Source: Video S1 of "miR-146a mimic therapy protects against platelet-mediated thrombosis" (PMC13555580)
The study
The authors compare blood platelets from wild-type (WT) mice and from mice lacking miR-146a (miR-146a−/−, C57BL/6J background, WT littermates as controls), testing platelet activation, metabolism and behaviour under flow.

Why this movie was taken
It is part of the microfluidics assays. Heparin-anticoagulated whole mouse blood was incubated with the dye DiOC6 (2 μM, green) to label platelets, then perfused through microchannels coated with collagen and blocked with BSA. The shear rate is 1,100 s−1, described as physiological arterial shear. Platelet adhesion and thrombus formation were recorded with a fluorescence microscope. Layout: two panels, labelled WT (top) and miR-146a−/− (bottom); the black area at left holds only the labels. Green signal reports labelled platelets on the channel; the other blood cells are not described as labelled. No inhibitor treatment is mentioned for this movie. No clock or scale bar is visible in the frames supplied; the frame interval, total duration, scale and flow direction are not stated.

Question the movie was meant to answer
How do platelets of each genotype accumulate on collagen under flow over time, and does this differ between the genotypes?

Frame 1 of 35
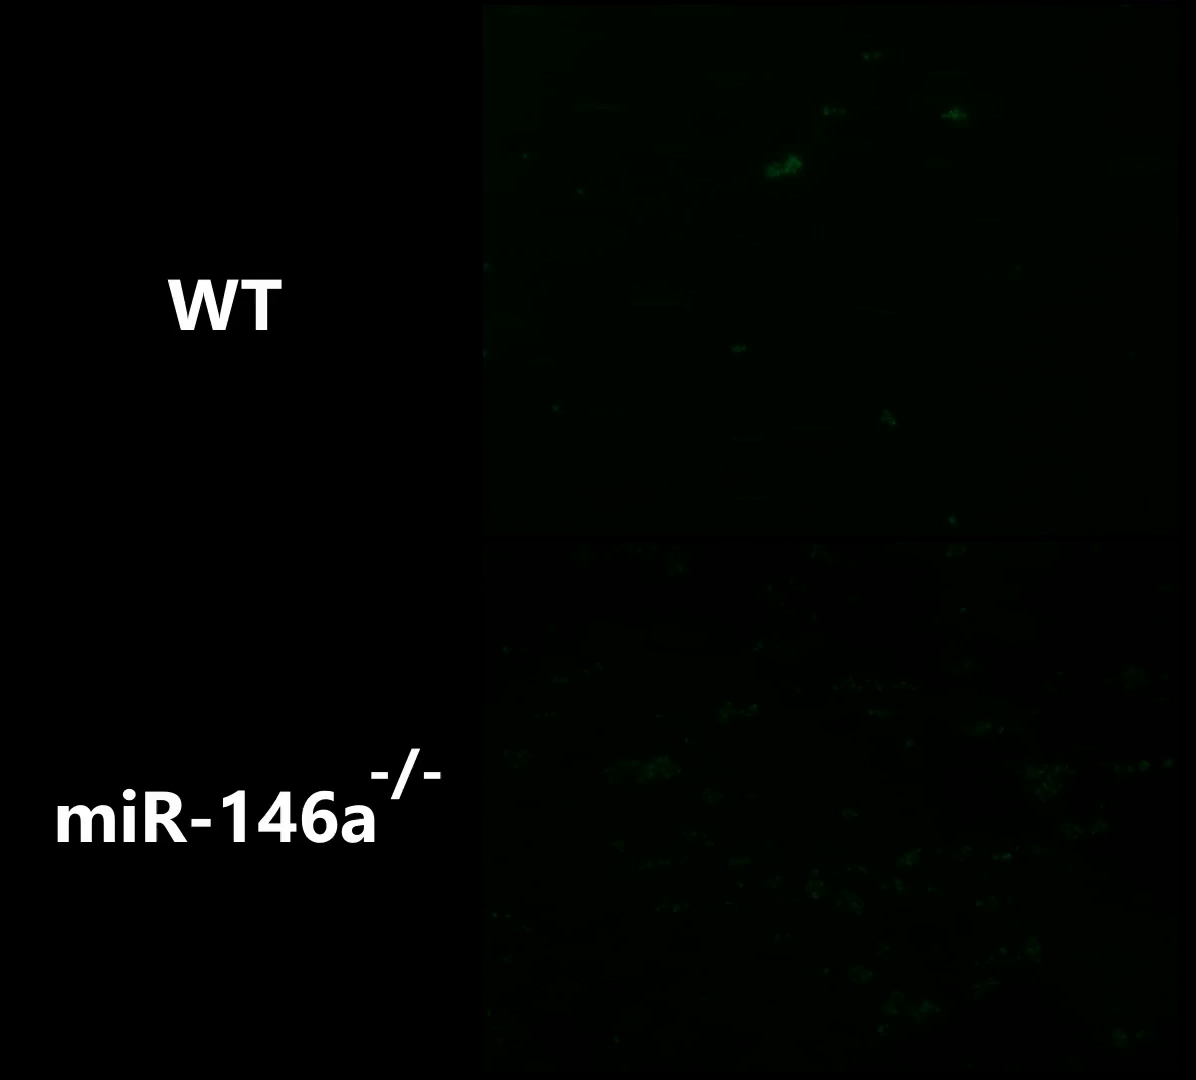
Platelets are starting to stick to a collagen surface that stands in for the exposed wall of an injured artery. At 1,100 s−1, flowing platelets pass too fast to bind collagen efficiently on their own. In work on other flow systems, plasma von Willebrand factor coats the collagen and slows them through GPIb, then GPVI and integrin α2β1 engage collagen and trigger activation. Released ADP and thromboxane, with αIIbβ3 binding fibrinogen and von Willebrand factor, then recruit further platelets into a thrombus. Heparin suppresses thrombin, so growth here should depend mainly on collagen and these platelet-derived signals. The experiment asks whether losing miR-146a, known elsewhere to restrain TRAF6/IRAK1 inflammatory signalling, changes this build-up.

Both surfaces already carry DiOC6-labelled platelets. WT platelets occupy only a few sites, mostly singles or small groups plus one brighter compact cluster; faint parallel streaks are probably platelets passing in the flow. The miR-146a−/− platelets have settled at many more sites, as dim, scattered small clusters, some elongated along the same axis as the streaks. This hints at more initial attachment, but the panels may not start at the same perfusion time, and dimness could reflect dye loading or focus as well as thin deposits.

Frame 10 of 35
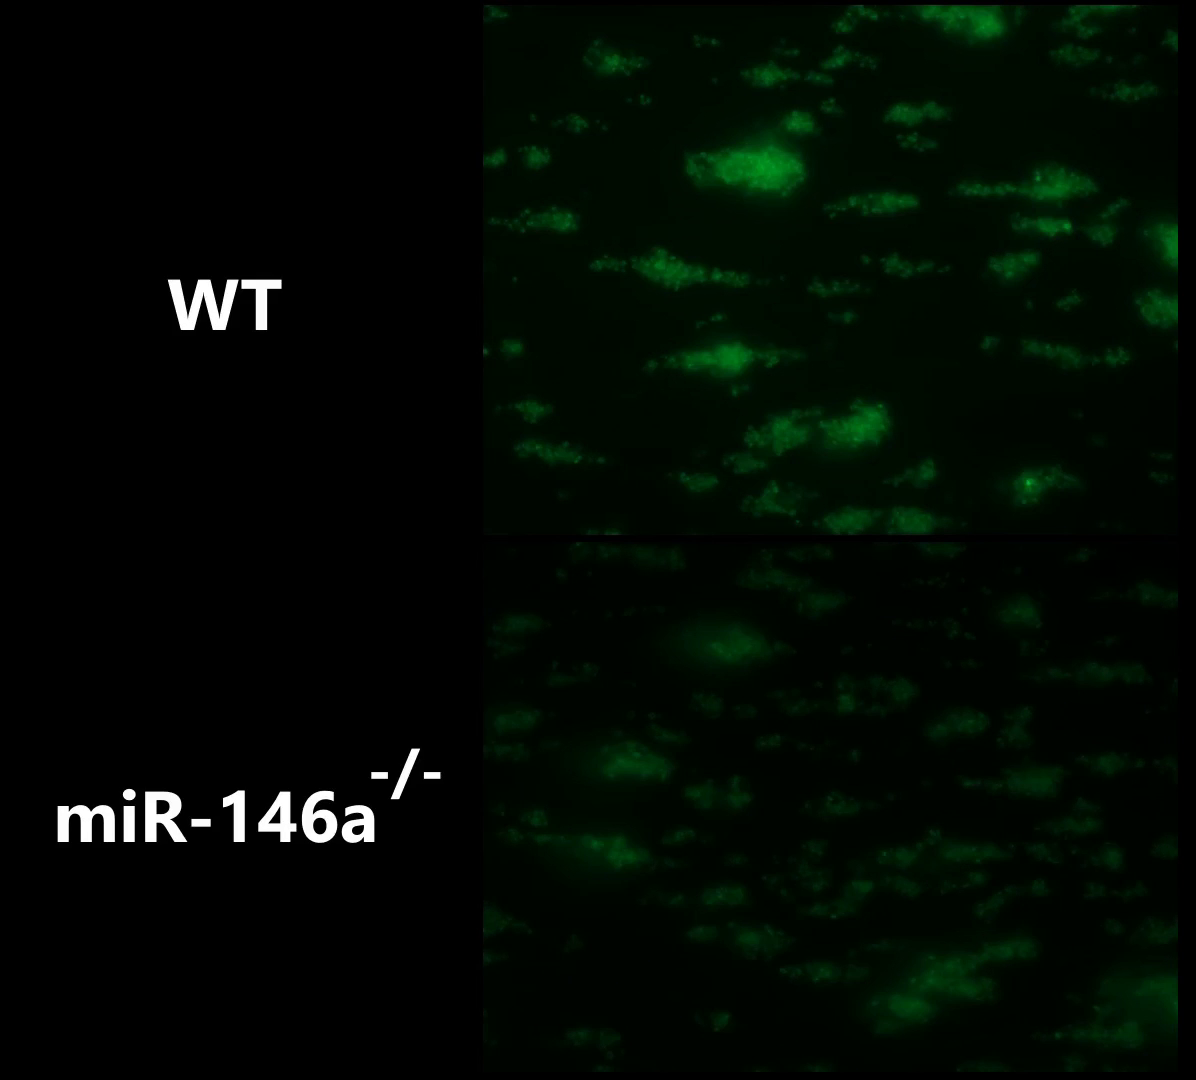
Platelets of both genotypes have passed from first attachment to thrombus growth, and WT platelets began with a burst of collagen capture. By frame 3 they had seeded sites across the WT surface, raising coverage from about 1% to 11%, mostly on bare collagen away from earlier deposits. After that, newcomers increasingly bound beside platelets already held, and WT coverage reached about 23%. The early compact cluster is now one of the largest aggregates, and two sites that held only a few platelets carry thick masses. This fits local ADP and thromboxane release activating αIIbβ3 on arriving cells, though the movie does not show those signals. Most aggregates stretch along the flow axis, probably because passing platelets are caught in line with those already held.

The miR-146a−/− platelets have also enlarged and joined their clusters, and hazy masses suggest some rise above the focal plane. They still cover more collagen, roughly 30%, but as thinner-looking, dimmer deposits than the WT aggregates. Because mutant platelets were dim from the start, weaker dye loading or exposure could explain this as well as thinner packing.

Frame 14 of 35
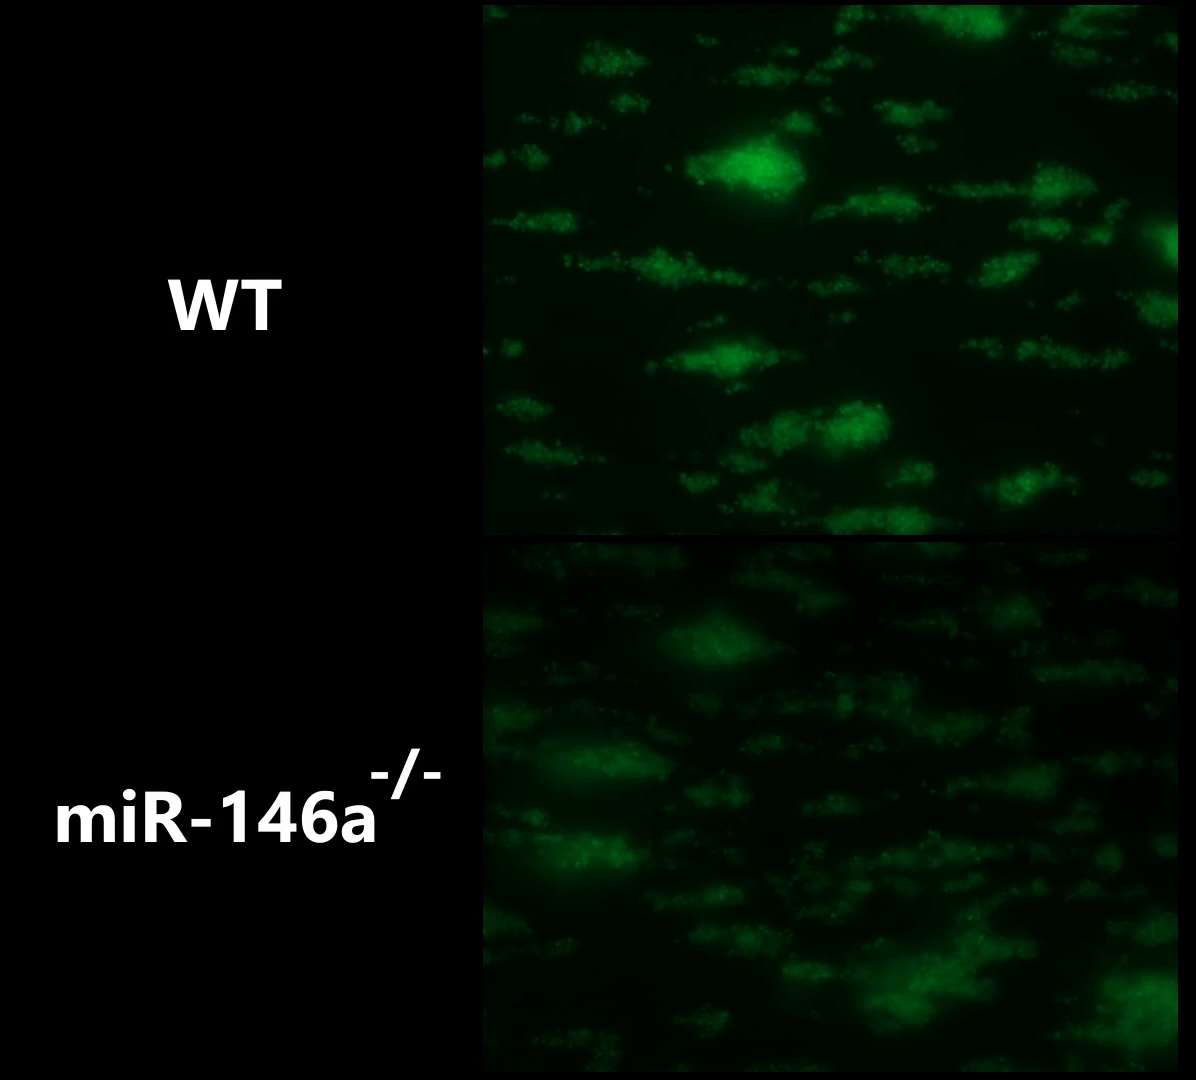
Thrombus growth is now more vigorous on the miR-146a−/− surface and is concentrated in a few large masses. Two mutant aggregates have lengthened and thickened, neighbouring deposits have fused into one broad thrombus, and another mass has expanded greatly, while many small clusters have barely changed. Probably the larger thrombi recruit best because they offer more activated αIIbβ3 and more local ADP and thromboxane. Weak dye loading cannot explain this gain within one panel, though out-of-focus haze from tall thrombi may exaggerate their area.

WT platelets are mostly consolidating existing sites: the compact aggregate has brightened with little change in footprint, two neighbouring deposits have joined, and a few others have filled in.

In both genotypes, several aggregates lengthen mainly at the same end along the flow axis while the opposite end stays put. Arriving platelets therefore seem to be captured preferentially on one side; without a stated flow direction, it could be the upstream face or the sheltered downstream tail.

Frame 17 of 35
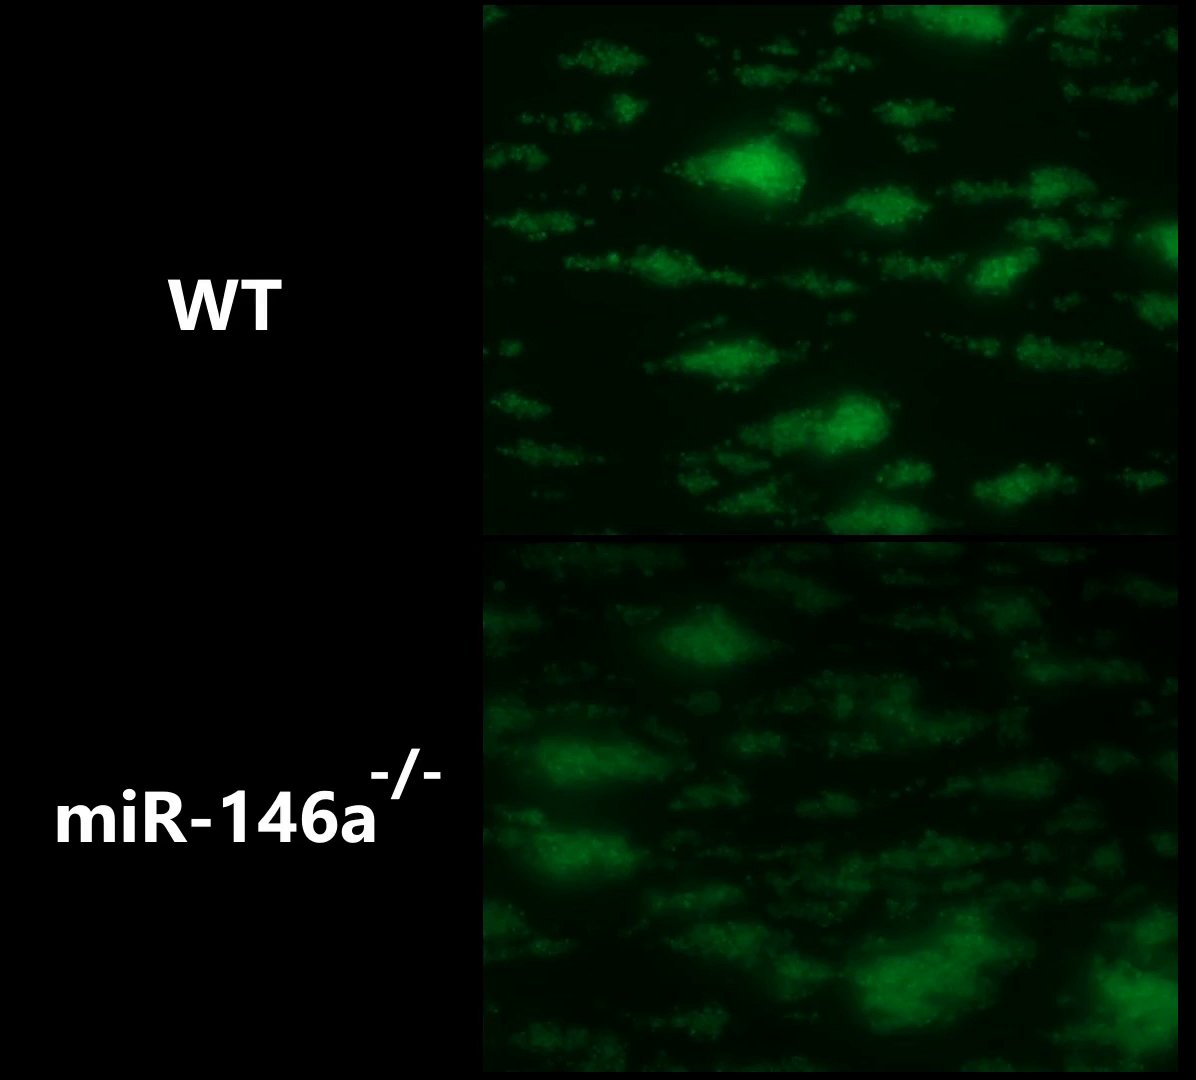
Aggregates of both genotypes are filling in and thickening as well as spreading. In WT, one elongated deposit has kept its length and thin tail while its body has broadened and brightened, gaining about a third in area. A stringy row of platelets has filled into a continuous aggregate, and a neighbouring pair has joined more completely. These deposits gain both area and signal, so newly captured platelets explain the change best. Thrombi can also tighten when αIIbβ3 bridges let platelet actomyosin pull cells together, but no aggregate here visibly shrinks to show it. The compact aggregate extends slightly at its tapered end while its blunt end stays put.

The miR-146a−/− platelets continue to favour the largest thrombi: the broad fused mass has filled in and brightened while its side arm shortened slightly, and the adjacent large mass has also brightened. Between them and the small clusters, some mid-sized deposits have broadened and begun to merge, while others lag and look fainter only beside their brighter neighbours. Individual mutant platelets are harder to resolve even in thin deposits, so focus drift, not just thrombus height, may widen their apparent area.

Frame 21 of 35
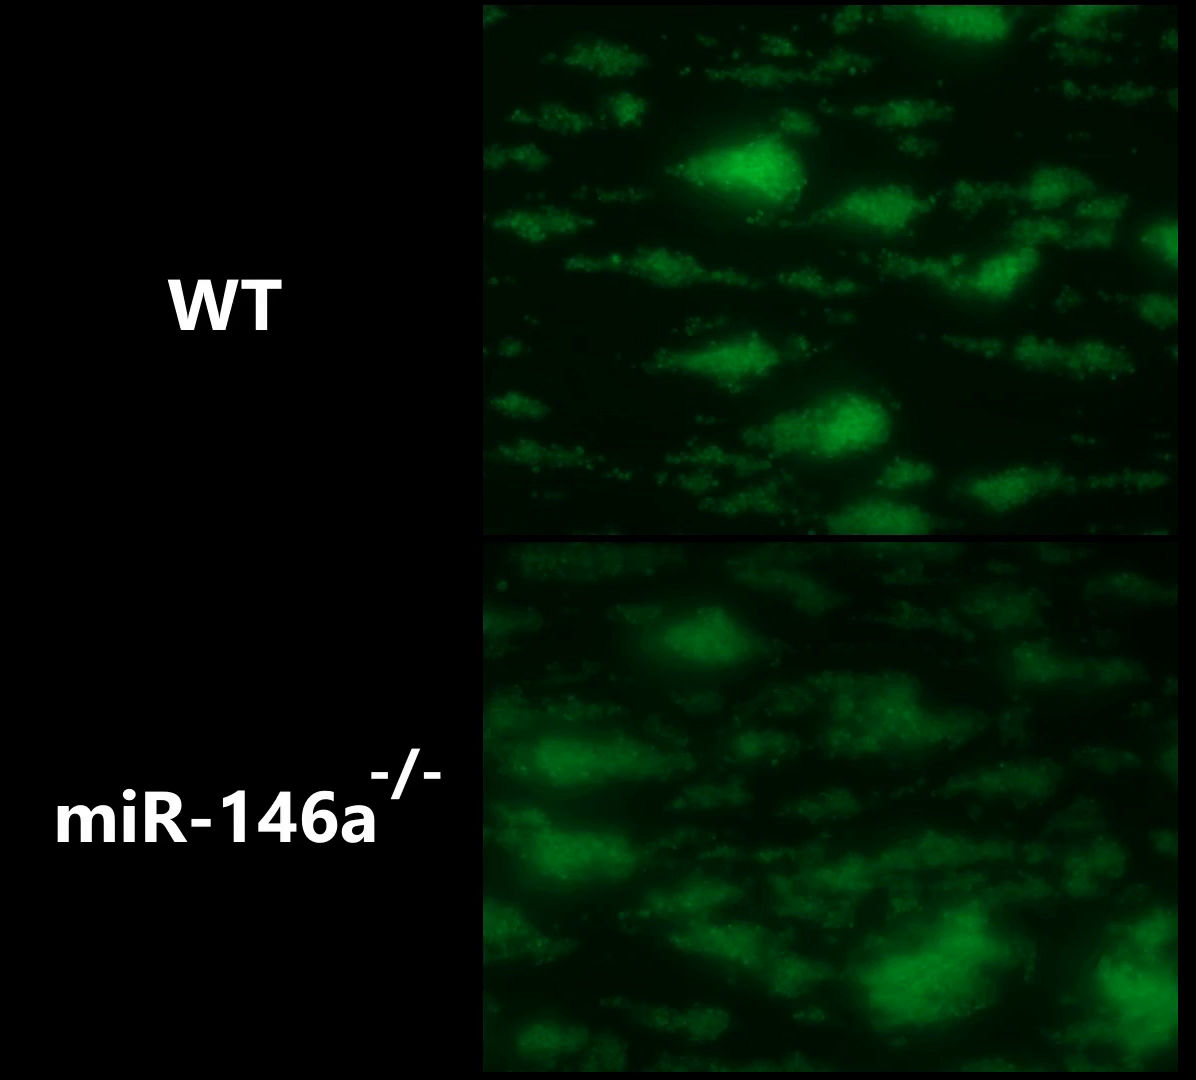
Growth on the miR-146a−/− surface is now spreading from the few dominant thrombi to the mid-sized deposits. One loose group of platelets has filled in and joined its neighbours as a broad aggregate, and a string of separate clusters has become a nearly continuous band. Platelets are probably bridging the short gaps through αIIbβ3, helped by ADP and thromboxane from deposits on both sides. The two largest masses have also brightened, though haze may enlarge their edges.

WT platelets are both enlarging and reshaping established thrombi. One bright aggregate has joined a thinner neighbouring deposit, and another has become more wedge-shaped. The compact aggregate has gained about a fifth in area without a brighter peak, mostly by extending its tapered end. Some thin deposits have stretched into sparse strings, consistent with platelets being lost or shifted as well as added.

One elongated mutant thrombus tapers toward the end opposite to the large WT aggregates, yet it advances at its broad end, in the same direction as they do. Its narrow tail stays put, so taper alone does not tell where platelets are being added, and the shared growth direction holds.

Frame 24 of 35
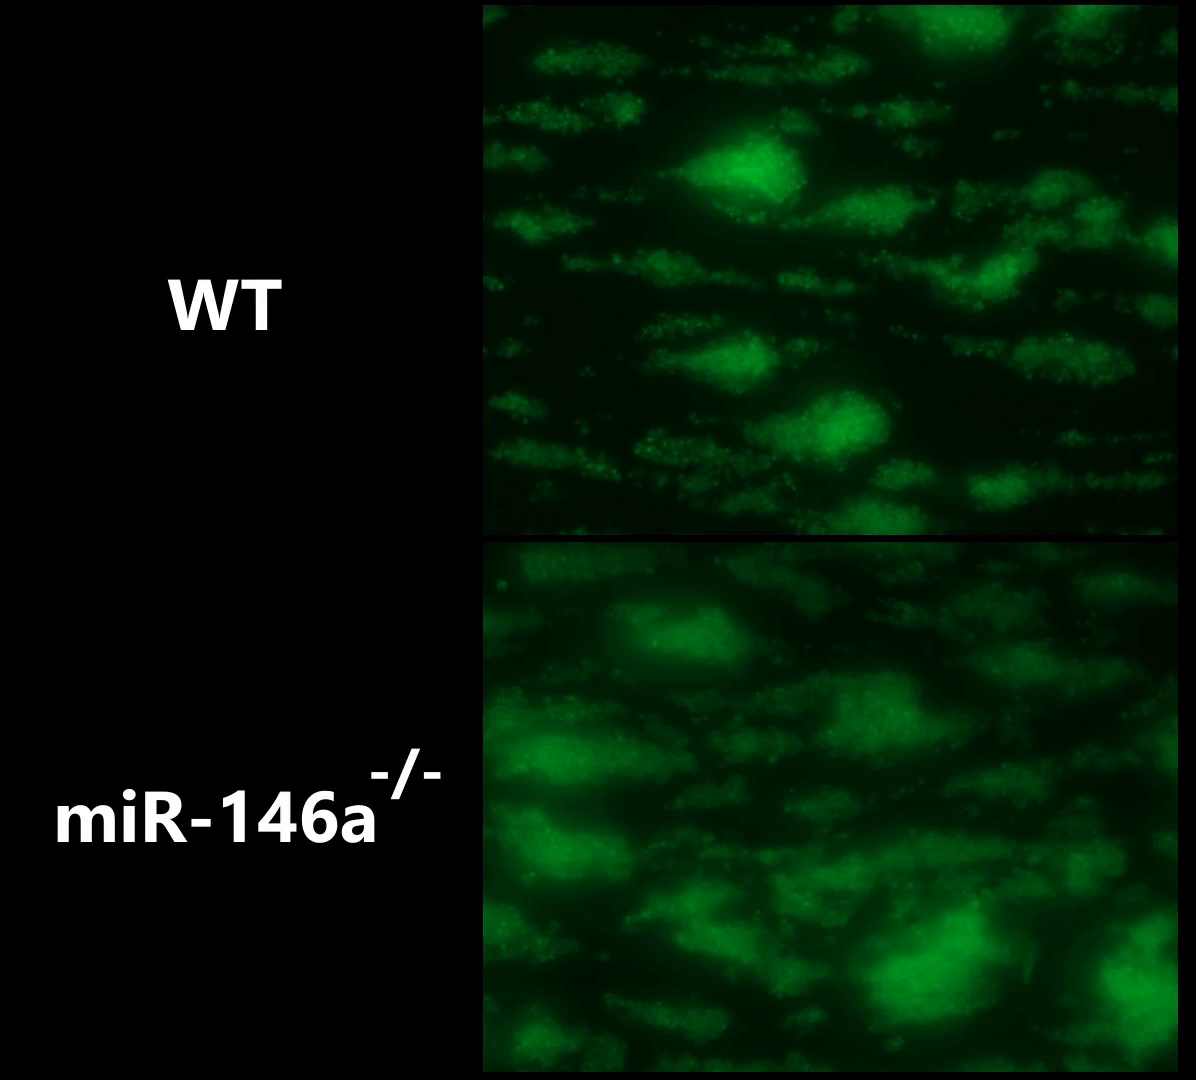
The miR-146a−/− platelets are still building thrombi, both by capturing newcomers and by absorbing neighbouring deposits. The isolated mutant thrombus has grown along the flow axis into a small adjacent deposit, becoming about a third longer and half again as large in area. The broad, loose aggregate has become a denser mass with a sharper outline, which suggests that platelets are filling its gaps. Haze has also risen between mutant thrombi, probably light from taller masses, so their general brightening overstates platelet gain; these shape changes are firmer evidence.

WT platelets are adding at all scales. One elongated deposit has widened into a grainy aggregate, a sparse patch has filled in, and a curved thrombus has become more continuous. The compact WT aggregate has kept its bright wedge, but a row of individually visible platelets now lies along one flank, and its area and signal have risen further. These newcomers stay distinct from the dense body, so they are probably more loosely held. In both genotypes platelets continue to be added mainly toward the end where the large WT aggregates taper.

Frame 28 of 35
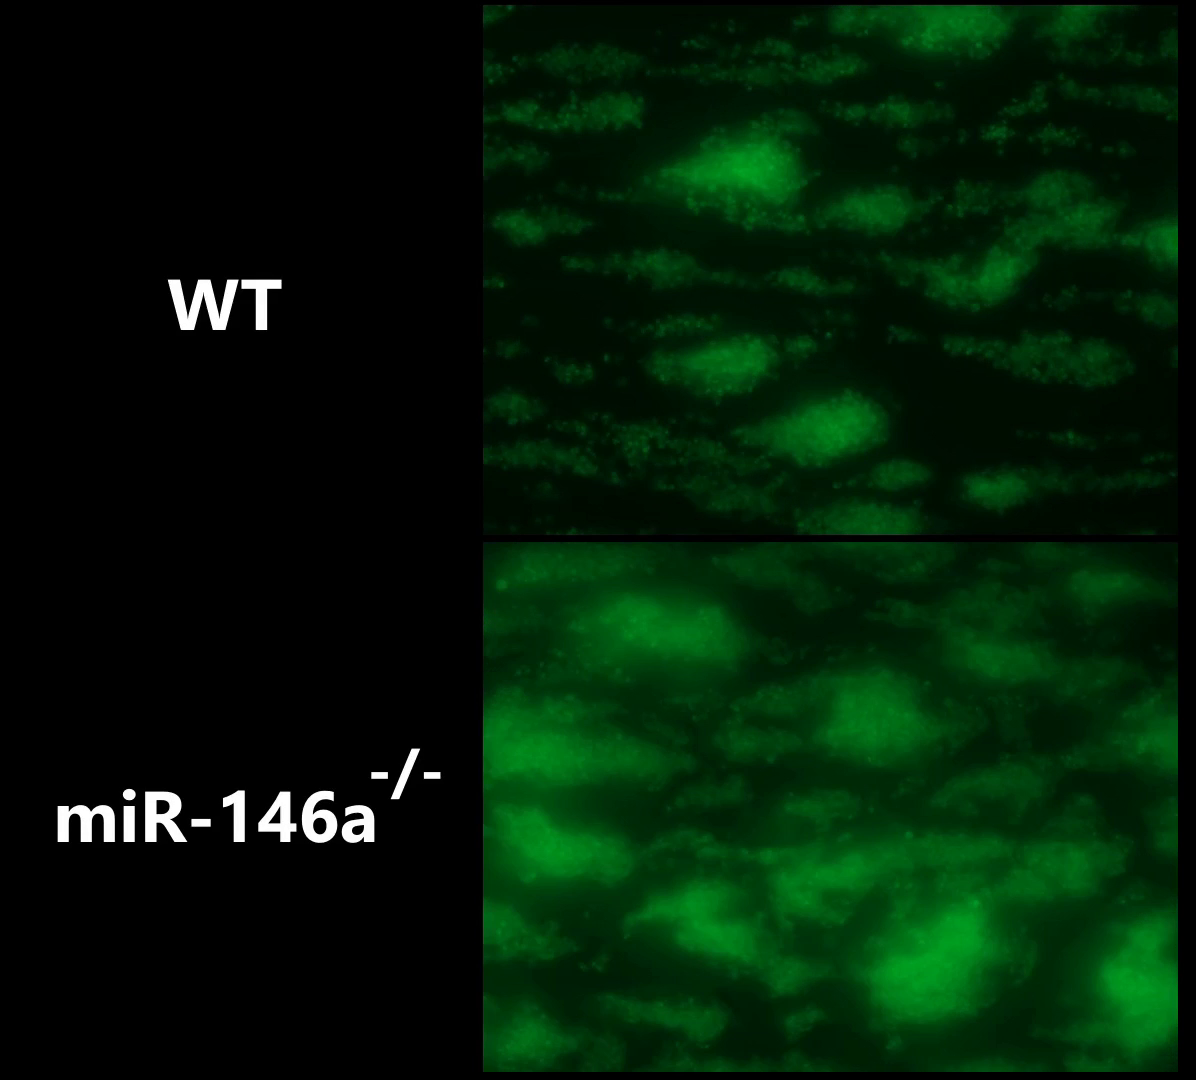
The two surfaces are diverging in signal: miR-146a−/− thrombi keep brightening, while WT platelets still spread over more collagen but their thickest aggregates begin to dim. The isolated mutant thrombus has extended further along the flow axis and broadened at its advancing end, and a nearby two-lobed deposit has become one brighter mass. The band of mid-sized deposits is thicker too, whereas the largest mutant masses keep nearly the same footprint, so growth has shifted toward joining and filling between them. Spreading haze fits taller thrombi but hides true edges.

WT capture is now most obvious in thin deposits. New strings of platelets lie on collagen that was nearly bare, two neighbouring deposits have become one continuous strip, a tapered thrombus has filled in at its narrow end, and the largest aggregate's loose fringe has grown into a broad band. WT coverage edges up from about 36% to 39%. Elsewhere one aggregate has lost its tail, and the thick WT cores are about 10% dimmer, which could reflect shedding, bleaching or a focus change. Extension toward the same end in both genotypes further supports a shared growth direction.

